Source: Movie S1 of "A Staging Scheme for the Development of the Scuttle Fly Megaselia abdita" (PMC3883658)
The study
The authors film living embryos of Megaselia abdita, a non-drosophilid fly used for evolutionary comparisons, and examine fixed, stained embryos, to describe its development and set up a staging scheme that can be compared with that of Drosophila melanogaster.

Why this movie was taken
It is the long overview recording, covering embryonic development in one embryo (time-lapse TL29). The embryo comes from the laboratory culture, with no experimental treatment described other than removal of the chorion (outer eggshell) for clear imaging. It lies under 10S voltalef oil at 25°C. Imaging is transmitted-light DIC with a 20x objective; there is no stain or fluorescent marker, so grey levels show only optical contrast. Single panel, lateral view, anterior left, dorsal up. The printed clock runs from 22.5 to 1891.5 min; the authors' times are after egg laying, with 22.5 min added to this movie for the estimated unrecorded start. The frame interval for this movie is not given in the main text. Scale bar 100 µm.

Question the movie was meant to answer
What visible changes in form occur during embryonic development of this fly, and when does each happen?

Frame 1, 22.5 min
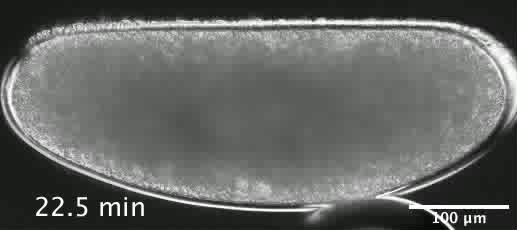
The Megaselia embryo is still a single, yolk-filled cell, with no cell boundaries, buds or pole cells at either end. Granular yolk and lipid scatter light and make its centre opaque, and its cytoplasm almost fills the vitelline membrane, which remains after chorion removal. The dorsal side is the flatter one and the posterior pole, where the close-up shows only a smooth granular margin, is where germline precursors should form.

In Drosophila and other flies, the zygotic nuclei divide rapidly without cytokinesis, driven by maternal RNAs and proteins. They spread through the yolk and then reach the cortex, where membrane grows inward between them to make the cellular blastoderm. Gastrulation, germband extension and retraction, dorsal closure, head involution and muscle activity follow, while maternal and zygotic patterning genes decide which cells do what. This unperturbed recording asks when each change of form occurs in Megaselia, so that its timetable can be compared with Drosophila's.

At 22.5 min after egg laying, the embryo is probably in its first cleavage cycles. Any nuclei lie too deep in the yolk to be seen with DIC, so the stage is inferred from the clock and the undivided, yolk-rich periphery.

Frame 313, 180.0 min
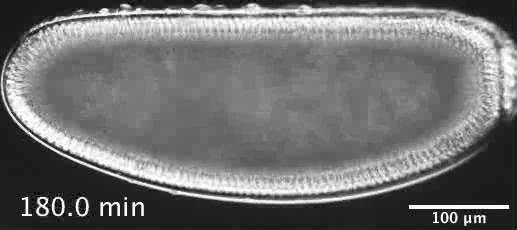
The Megaselia embryo has moved from a syncytium to a late, cellularising blastoderm: a continuous layer of tall, narrow units with radial boundaries now encloses the yolk. Its periphery stayed granular and unpartitioned until 99.5 min. By 103 min coarse, rounded units had appeared along the cortex, probably cytoplasmic islands around nuclei that had just reached it, and round buds bulged from the posterior pole. The cortical units became finer between about 113 and 152 min, as expected if nuclei divided again without cytokinesis, and then lengthened inward.

The posterior buds had rounded into separate cells by about 110 to 117 min, well before the somatic layer was partitioned, so they are almost certainly the pole cells, the germline precursors. They still lie outside the posterior epithelium, partly cut off by the field edge.

In Drosophila, microtubules elongate the nuclei while vesicle delivery and actomyosin at the furrow tips drive membrane inward. The same machinery probably acts here, while yolk is sorted into the centre, leaving the clearer rim. Whether the cells have closed basally cannot be resolved, and no gastrulation fold is visible yet.

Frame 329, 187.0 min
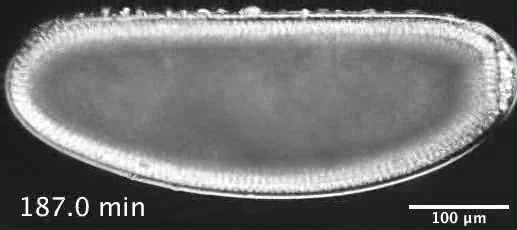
The blastoderm epithelium shows no clear change of form over these 7 minutes. Its tall, narrow cells still enclose the yolk in a layer of about the same depth, with no cephalic, ventral or posterior fold. The softer inner border cannot be read as basal closure, because focus shifts and the whole embryo moves slightly inside the field. Cellularisation is therefore finishing or just finished. In Drosophila, actomyosin rings at the furrow tips would now be constricting to close the cell bases, which DIC would not show here.

The posterior pole is now more fully in view and strengthens the earlier identification of pole cells: a cluster of rounded cells sits between the columnar epithelium and the vitelline membrane. Their round shape and separate position fit germline precursors that budded off before the somatic cells formed. In Drosophila, germ plasm specifies these cells, and the posterior midgut later carries them inward; here they still lie outside.

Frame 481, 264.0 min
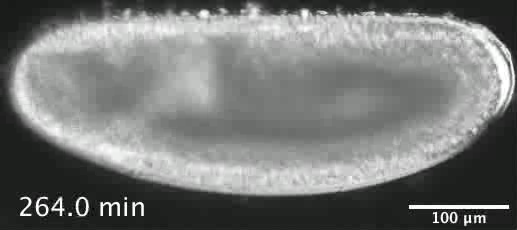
The embryo has gastrulated and its germband has extended rapidly. Until about 211 min the blastoderm stayed columnar. From about 215 min its ventral inner border thickened and became uneven, and by 222 to 225 min a thick, granular layer lay inside the ventral surface, probably internalising mesoderm. A shallow dorsal notch marked the start of the cephalic furrow at about the same time and became an oblique fold across the head-trunk boundary by 232.5 min.

The posterior epithelial plate carried the pole cells with it: the plate and the bright cell cluster outside it tilted dorsally from 225 min, and by 232.5 min the plate had swung onto the dorsal side and dished into a pocket holding that cluster. The pocket's mouth narrowed by 236 min, leaving a gap at the posterior pole. Its front then travelled roughly 100 µm between 236 and 250 min and slowed near the cephalic furrow, so the fast phase is largely over. In Drosophila, myosin-driven cell intercalation and pull from the invaginating posterior midgut power this movement; a similar mechanism is likely here, though individual cell exchanges are not resolved.

The pale mass between the fold and the germband front is probably yolk squeezed between them.

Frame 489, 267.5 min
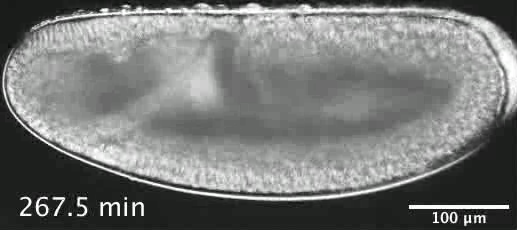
The germband shows no clear advance over these 3.5 minutes. The border between the pale yolk and the darker interior behind it stays just behind the head, and the yolk keeps much the same outline. This fits the slow phase of extension that follows the fast one, although in Drosophila cells keep intercalating during slow extension, and so short an interval could hide a small advance.

A focus change accounts for most of the difference, but it exposes the tissue better. The dorsal head and ventral trunk epithelia still have tall, radially arranged cells, while germband tissue continues around the posterior pole onto the dorsal side as a thick, granular layer. A smoother zone beneath the ventral epithelium is consistent with internalised mesoderm, though its boundary is not sharp.

No rounded pole cells lie in the posterior gap, in keeping with their having ridden dorsally with the posterior plate. They are presumably inside the invaginated pocket near the germband front, but they cannot be picked out there.

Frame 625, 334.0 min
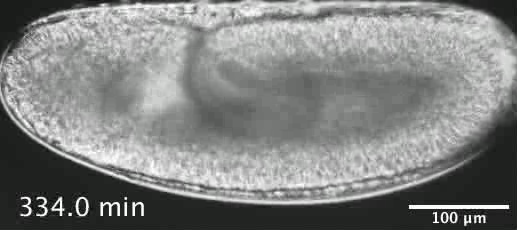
The germband is still extending, but slowly, and an outer layer now separates from its dorsal surface. Its front gains roughly 25 to 30 µm on the head over about 66 minutes, against about 100 µm in 14 minutes during the fast phase. The pale yolk ahead narrows as it is squeezed between head and germband. Behind the front, a curved, pale-walled pocket becomes traceable from about 281 min and is clearly hooked by 299 min, a good candidate for the invaginated posterior gut. Pole cells cannot be identified in it.

From about 278 min a dark seam appears above the dorsal germband and lengthens toward the tail and over the cleft behind the head. In Megaselia the serosa, an extraembryonic epithelium, starts to expand about 35 min after germband extension begins (PMC6231767), so the seam probably separates the early serosa and amnion from the germband.

A second thin contour lies between the ventral epithelium and the vitelline membrane from about 288 min. In published recordings the serosa passes the poles only about 150 min after extension begins (PMC6231767), so this ventral contour is more likely a perivitelline gap than serosa.

The cephalic notch fades, and the dorsal head epithelium loses its columnar order, perhaps through cell divisions.

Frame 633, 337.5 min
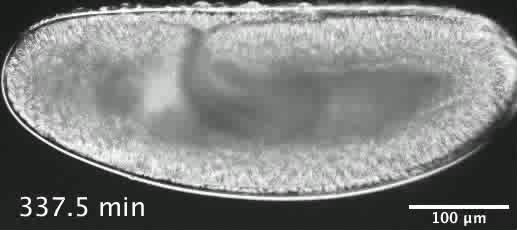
The germband shows no clear advance in these 3.5 minutes, as expected for slow extension: at its recent average rate, it would gain only 1 to 2 µm. Its dark front still abuts the pale yolk behind the head, and the slight narrowing of that yolk is no larger than a focus change could produce. The hooked pocket behind the front, the candidate posterior gut, persists but is blurrier.

The thin contour below the ventral epithelium is no longer separable, leaving only a narrow dark gap under the vitelline membrane. A tissue sheet would not withdraw this fast, so the contour depended on the focal plane, which fits a perivitelline gap better than a spreading serosa. The seam above the dorsal germband, where serosa and amnion are expected at this stage, is still present.

Around the posterior turn, the new focus shows a faint line within the thick ventral germband, parallel to its surface. It may be the boundary between ectoderm and internalised mesoderm, but cell layers are not resolved.

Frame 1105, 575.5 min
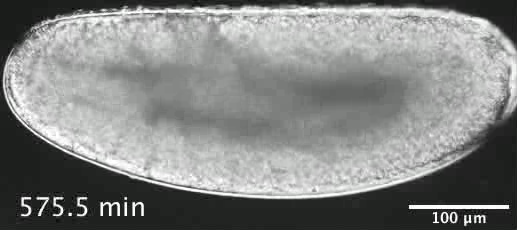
The germband has finished extending and begun to retract, so the trunk is reversing its path. Its dorsal front gained roughly 20 to 25 µm on the head by about 456 min, barely moved until 495 min, then had started back by 533.5 min. It withdrew roughly another 30 µm by 575.5 min, so retraction is speeding up. The cleft behind the head has widened into a broader, softer zone.

In Drosophila, trunk cells change shape during retraction while the amnioserosa helps pull the germband and keeps attached to it. Megaselia has separate amnion and serosa, so amnion probably bridges the gap here, although it cannot be traced. In other recordings the serosa closes along the ventral midline about 190 to 240 min after extension begins (PMC6231767). At the matching time here, about 425 to 457 min, a fine line lies just beneath the ventral membrane; it could be serosa, but no moving edge can be followed.

The bright yolk wedge disappeared by about 456 min, and the interior became darker bands around a paler core, perhaps yolk being reshaped by gut and mesoderm. The hooked pocket can no longer be followed. The epithelium also lost its columnar order, consistent with divisions and neuroblast delamination; shallow ventral notches may be early segmental grooves.

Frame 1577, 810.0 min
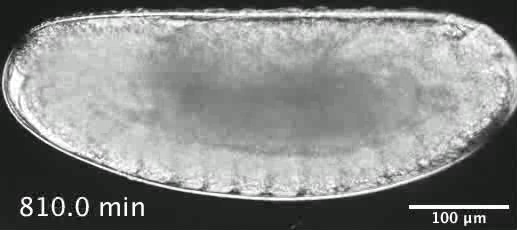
The germband has completed its retraction, so the trunk segments now lie mostly in their final order along the ventral side, with the tail near the posterior pole. Its dorsal front withdrew about 65 to 75 µm in each of two successive 38-minute spans up to 652.5 min, more than twice its earlier rate, then nearly stopped by about 665 to 670 min. An oblique line that appears near the tail is probably hindgut, which turns with the caudal end.

Ventral notches at 652.5 min deepen into regular furrows about 30 µm apart, strengthening the segmental-groove reading. In Drosophila, engrailed and Hedgehog signalling positions such grooves at segment borders.

The dark bands merge into one central mass with a clearer ventral edge, consistent with midgut enclosing yolk, although its epithelium is not resolved. The head draws back from the anterior membrane, perhaps starting involution. Neither the margins of the dorsal opening nor any rupture of the serosa can be seen.

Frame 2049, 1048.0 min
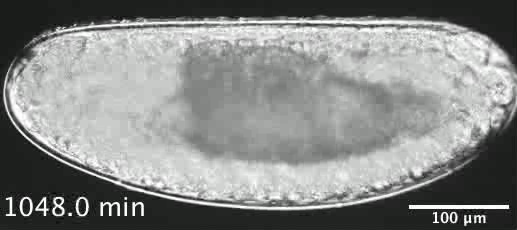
The embryo passes abruptly through what is probably serosal rupture, then closes dorsally and consolidates its gut. Until 897.5 min pale tissue dips into the yolk's dorsal side, a curved wall rounds its posterior end, and ventral furrows are deep. In the next 3.5 minutes the ventral trunk surface jumps about 8 µm tailward while posterior and dorsal tissue shifts too; the head follows between 904.5 and 911.5 min. Yolk fills the dorsal dip by about 915 to 922 min, and the furrows shrink to small notches. In Megaselia the serosa ruptures abruptly near the posterior pole, the tear spreads forward ventrally, and the sheet contracts onto the dorsal opening (PMC5851697) in under 30 minutes (PMC9574642). The suddenness and the posterior-to-anterior order match, although the torn edge itself is not resolved.

Dorsal tissue keeps settling until about 925 min, fitting serosa being internalised. By 967.5 min the yolk is one compact, sharply bounded mass with a blunt front and a tapered rear, consistent with midgut epithelium closing around it, and a continuous pale layer separates it from the dorsal membrane. Closure usually ends about 50 min after rupture (PMC5851697), so it is probably finished. No midgut constrictions are visible.

The gap before the head is notched between lobes until about 930 min, then narrows; head involution is plausible.

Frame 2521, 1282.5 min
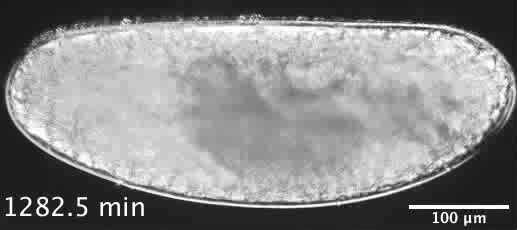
The midgut is dividing its yolk-filled sac into chambers and then folding it. At 1048 min the yolk is still one mass; by 1055 min a faint transverse line and a dorsal nick mark the first constriction, and by 1062 min a sharp boundary separates a front chamber while a second one cuts off a small rear chamber. In Drosophila, visceral muscle makes such constrictions where Hox genes (Antp, Ubx, abd-A) control Dpp and Wingless signalling. A similar system probably acts here, and because the constrictions follow dorsal closure there, they support closure being complete.

The chambers then keep changing shape. At 1079.5 min the front boundary bends and another line crosses the middle chamber, by 1097 min the main boundary slants, and by 1125 min the rear gut shows curved folds. This fits a lengthening, looping tube, perhaps with visceral muscle contractions. A pale, rounded body, unidentified, persists in the dorsal indentation. Late boundaries blur, so chambers cannot be counted reliably.

From about 1150 min the whole embryo, including the head, begins to shift slightly and intermittently, having been nearly still before. These are probably the first body-wall muscle twitches. Yolk also reaches farther ventrally, narrowing the pale band that probably includes the nerve cord; partial rolling could explain this.

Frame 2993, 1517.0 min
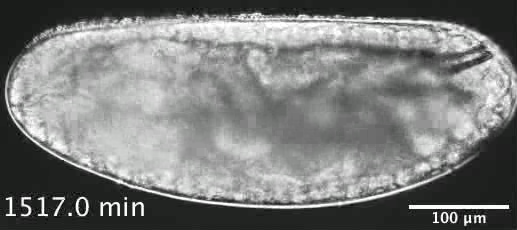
The embryo's tracheal system has probably filled with gas, a late step in preparing to breathe as a larva, and it did so within about 7 minutes. No dark tube is visible at 1482 min; at 1485.5 min stretches of one appear in the middle and rear trunk, and by 1489 min a continuous dark line runs beneath the dorsal body wall from near the head to the tail, ending in two dark prongs. These fit the paired dorsal trunks and posterior spiracles. Gas refracts light very differently from tissue, which explains the strong contrast, and the tubes stay dark afterward, so refocusing alone is unlikely. In Drosophila, epithelial cells first secrete a chitin-based lining, then absorb the luminal liquid, partly through ENaC sodium channels, before gas rapidly replaces it. There, filling coincides with body contractions and needs differentiated somatic muscle (PMC4736026).

Here too the body moves around this time: the tail withdraws from the posterior membrane at 1478.5 min and returns by 1482 min, and the head end withdraws at 1492.5 min, suggesting body-wall muscle contraction. Meanwhile the midgut keeps folding: its front chamber breaks into slanting bands, and rear loops rearrange between 1321 and 1478.5 min. The pale dorsal body persists, still unidentified.

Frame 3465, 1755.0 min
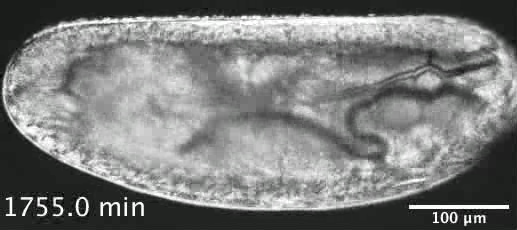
The embryo now behaves as a nearly finished larva that moves inside its membrane. The front half draws away from the ventral membrane at 1541.5 min, the rear from the posteroventral membrane at 1597.5 min, and both tracheal prongs face the viewer side by side at 1611.5 min. By 1636 min the prongs are lost and a transverse tube shows at the front of a dark longitudinal trunk, consistent with rolling. The earlier arrangement returns by about 1664 to 1674.5 min, and a ventral gap near the head comes and goes between 1695.5 and 1716.5 min. These reversals fit body-wall muscle contraction. In Drosophila, such movements begin as muscle-driven twitches and become coordinated by motor circuits.

The gas-filled trachea reading grows stronger: the trunk behind the spiracles resolves into two dark walls around a paler lumen, with a short dorsal branch, probably a transverse connection between the trunks.

A winding dark tube, probably hindgut or a Malpighian tubule, becomes distinct in the posterior trunk. Its loop narrows to a hairpin at 1716.5 min, then reopens into a hook, so body or gut muscle probably deforms it rather than growth. The larva has not hatched.

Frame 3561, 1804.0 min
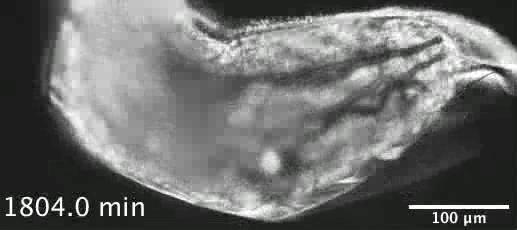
The larva is hatching. At 1800.5 min its body still fills the old outline, but by 1804 min it bends sharply: the front half turns dorsally out of the field and the tracheal ends move about 50 to 60 µm forward. An intact vitelline membrane would not allow this, so it has probably torn within these 3.5 minutes. A thin, folded sheet trailing from the tail is probably part of the membrane or its lining pulled out of shape, so escape may be incomplete. Neither the tear nor the head is visible. In Drosophila, peristaltic body-wall contractions and mouthhooks rupture the membrane.

Beforehand, the larva stays confined while its gut keeps moving: the dark tube's hook opens into a V by 1769 min, then forms a small rounded loop by 1793.5 min. These reversals strengthen the muscle reading. Two dark tubes remain near the tail after the body bends, fitting gas-filled trunks held open by stiff cuticle, although loss of the transverse branch from view by 1779.5 min is probably a focus effect.

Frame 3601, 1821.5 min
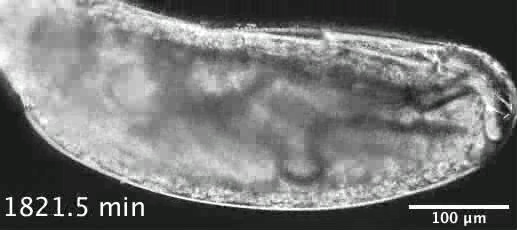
The larva is still hatching: its rear half remains inside the vitelline membrane, while its front extends out of the field, so escape is incomplete. The tail slides within the shell instead of steadily leaving it. By 1807.5 min its tracheal ends are drawn about 30 µm farther forward, exposing a space beneath the posterior shell; they then move back, forward slightly, and finally about 40 µm rearward by 1821.5 min, when the tail refills the posterior end. Such reversals fit alternating body-wall contraction and relaxation, probably peristalsis or bracing against the shell.

The shell regains a smooth outline around the rear body, so it springs back after each deformation; the folded sheets behind the tail are probably its buckled part or an inner lining. Meanwhile the sharply raised front straightens, and a ventral step appears near it by 1818 min, perhaps the tear's edge.

A cross-link between the tracheal trunks reappears around 1814.5 min, supporting its loss as a focus effect. The dark tube's loop widens and narrows again.

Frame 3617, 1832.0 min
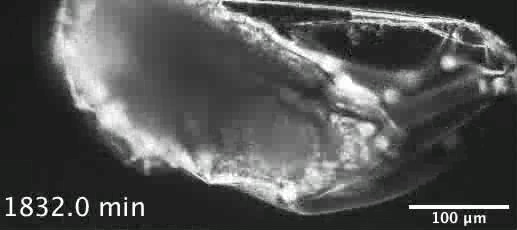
The larva is now pulling its rear forward inside the vitelline membrane in a longer stroke than any so far. At 1825 min its front lowers and bulges past a ventral step, supporting my reading of that step as the tear's edge, while the tail remains near the posterior shell. By 1828.5 min the front turns sharply dorsally again and the tail lies about 50 µm from the shell's end; by 1832 min that gap exceeds 100 µm, so withdrawal is rapid. Whether it will hold is not yet clear, given the earlier reversals.

In Drosophila larvae, body-wall contractions sweep from tail to head in forward crawling; similar waves, with the front bracing outside, probably drive this pull. The emptied shell stays curved and transparent around the space.

A thin strand links tail and shell at 1828.5 min, perhaps a lining or membrane remnant. Rounded bodies in the vacated space are unidentified, possibly droplets. The rear has not fully emerged, and loss of gut detail probably reflects defocus as the body tilts.

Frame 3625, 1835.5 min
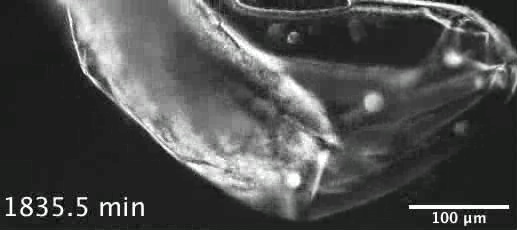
The larva keeps withdrawing from the vitelline membrane, with no backslide between these two time points. Its tail moves roughly 55 to 60 µm farther forward, widening the space to the shell's posterior end to about 165 µm. The visible trunk also becomes slimmer and smoother, as expected if circular constriction or stretch elongates it while the front, beyond the field, pulls; a tilt or focus change could add to this.

Folds fan from the tail toward the empty shell end, suggesting that a thin lining or membrane is being dragged or stretched. The dorsal shell wall seems to sag inward, consistent with buckling as the larva stops supporting it.

A thin, taut line now runs along the ventral trunk, separated from tissue by a narrow gap near the front and apparently continuing toward the shell. It is probably the shell wall, though lifted cuticle is possible. The former step is only a kink in this line, weakening my reading of it as the tear's edge. The rear has still not emerged.

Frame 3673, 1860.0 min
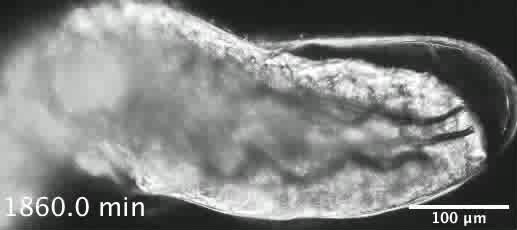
The larva first pulls farther out of the vitelline membrane, then backs almost completely into it, so its strokes remain reversible. By 1846 min its tail moves roughly another 100 µm forward, with bright strands stretched between tail and shell. It slips back about 50 µm by 1849.5 min, re-enters most of the shell by 1853 min and reaches its posterior end at 1856.5 min, then ends about 35 µm from it at 1860 min. Relaxation or a reversed body-wall wave probably drives the return; elastic recoil of the strands could help. They may be a serosal cuticle or other lining, but this is a guess.

At 1846 min tissue separates from the taut ventral line, strengthening its reading as shell wall. At 1860 min the body bulges in front of the line's kink, again making a tear edge plausible there.

The tracheal trunks reappear with dark, sharply outlined ends, so they have probably stayed gas-filled through this bending. The shell regains its smooth curve. A rounded, defocused body in the front remains unidentified.

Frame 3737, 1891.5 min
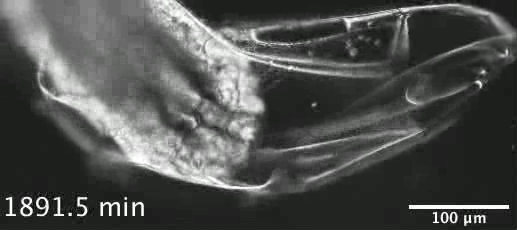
The larva is still hatching when the recording ends: its front is outside, but its rear remains within the shell. It makes three more forward strokes. At 1863.5 min its tail lies roughly 270 µm from the shell's posterior end, with strands stretched across the space; at 1867 min it has slipped back to about 110 µm; at 1870.5 min it is about 265 µm forward again, and by 1874 min it has slid back to refill the shell. By 1877.5 min the larva has withdrawn once more, and it then holds its tail about 250 to 270 µm forward through 1891.5 min, its longest sustained withdrawal so far.

The tail is now broad, blunt and creased, suggesting that longitudinal body-wall muscles shorten the rear segments. The front probably provides the anchorage, though it lies out of view.

A free ventral edge beside the trunk, separate at 1881 min and curled against the body at 1891.5 min, strengthens the torn-shell reading. Inner sheets separate and fold within the vacated shell, supporting more than one layer; a serosal cuticle remains a guess. Small rounded bodies left there are unidentified, and complete escape is not recorded.

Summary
The Megaselia embryo turns one yolk-filled cell into a moving larva by combining cell formation, tissue folding and, later, muscle activity. Cortical units and posterior pole-cell buds appear at 103 min, and a columnar, cellularising blastoderm surrounds the yolk by 180 min. Gastrulation begins at about 215 min, and the posterior plate carries the pole cells dorsally by 232.5 min. The germband advances about 100 µm between 236 and 250 min, creeps forward until about 456 min, begins retracting by 533.5 min and nearly stops by about 670 min. In Drosophila, cell intercalation and midgut pull extend the germband, while cell shape changes and amnioserosa help retract it; related mechanics are likely here.

Segmental furrows deepen until an abrupt shift of the whole embryo at 897.5–911.5 min, probably serosal rupture. The gut then gathers yolk into a compact mass by 967.5 min and divides into chambers from 1055 min, probably through visceral muscle. Twitch-like movements begin near 1150 min, gas-filled tracheae appear at 1485.5–1489 min, hatching starts between 1800.5 and 1804 min, and the rear remains inside the shell at 1891.5 min.

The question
This movie answers the question partly. It clearly times the main visible transitions in one embryo: undivided egg (22.5 min), pole-cell budding (103), columnar blastoderm (180), gastrulation and rapid germband extension (215–264), slow extension (334), retraction (533.5–670), segmental furrows (652.5–897.5), compact yolk-filled gut (967.5), gut constriction (1055 onward), probable tracheal filling (1485.5–1489) and hatching (from 1800.5–1804).

It does not resolve early nuclear cycles, basal cell closure, serosal spreading or pole cells after they enter the posterior pocket. Serosal rupture is inferred from a sudden posterior-to-anterior shift, and dorsal closure and head involution remain inferred. Focus changes and rolling blur some onsets. One embryo gives no measure of variation, and complete escape is not recorded.

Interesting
1. *Reversible hatching.* The larva withdraws far from the posterior shell by 1846 min, reaches its end again at 1856.5 min, and repeats such reversals before holding its tail forward from 1877.5 min. Intermittent anchorage, or recoil of the attached strands, could explain this. The reversals are certain; their cause is not. Filming whole larvae with labelled muscles, then cutting the strands, would separate these explanations.

2. *An abrupt shift before gut compaction.* Between 897.5 and 911.5 min trunk tissue, then head tissue, jumps by several micrometres and yolk fills the dorsal side. Order and speed fit serosal rupture, which in Megaselia starts near the posterior pole (PMC5851697), but no torn edge is seen. Labelling serosal membranes, or blocking serosal formation by zerknüllt RNAi, would test this, and would also show whether the sheets left in the hatched shell are serosal cuticle.

3. *Fast air-filling before hatching.* The tracheal trunks become dark within about 7 minutes, more than five hours before visible hatching and around the time of body contractions. In Drosophila, filling needs differentiated somatic muscle (PMC4736026). Gas is likely; a link to contraction is a guess. Focal stacks of several embryos, with luminal dye, muscle block and ENaC inhibition, could time filling and test its mechanism.

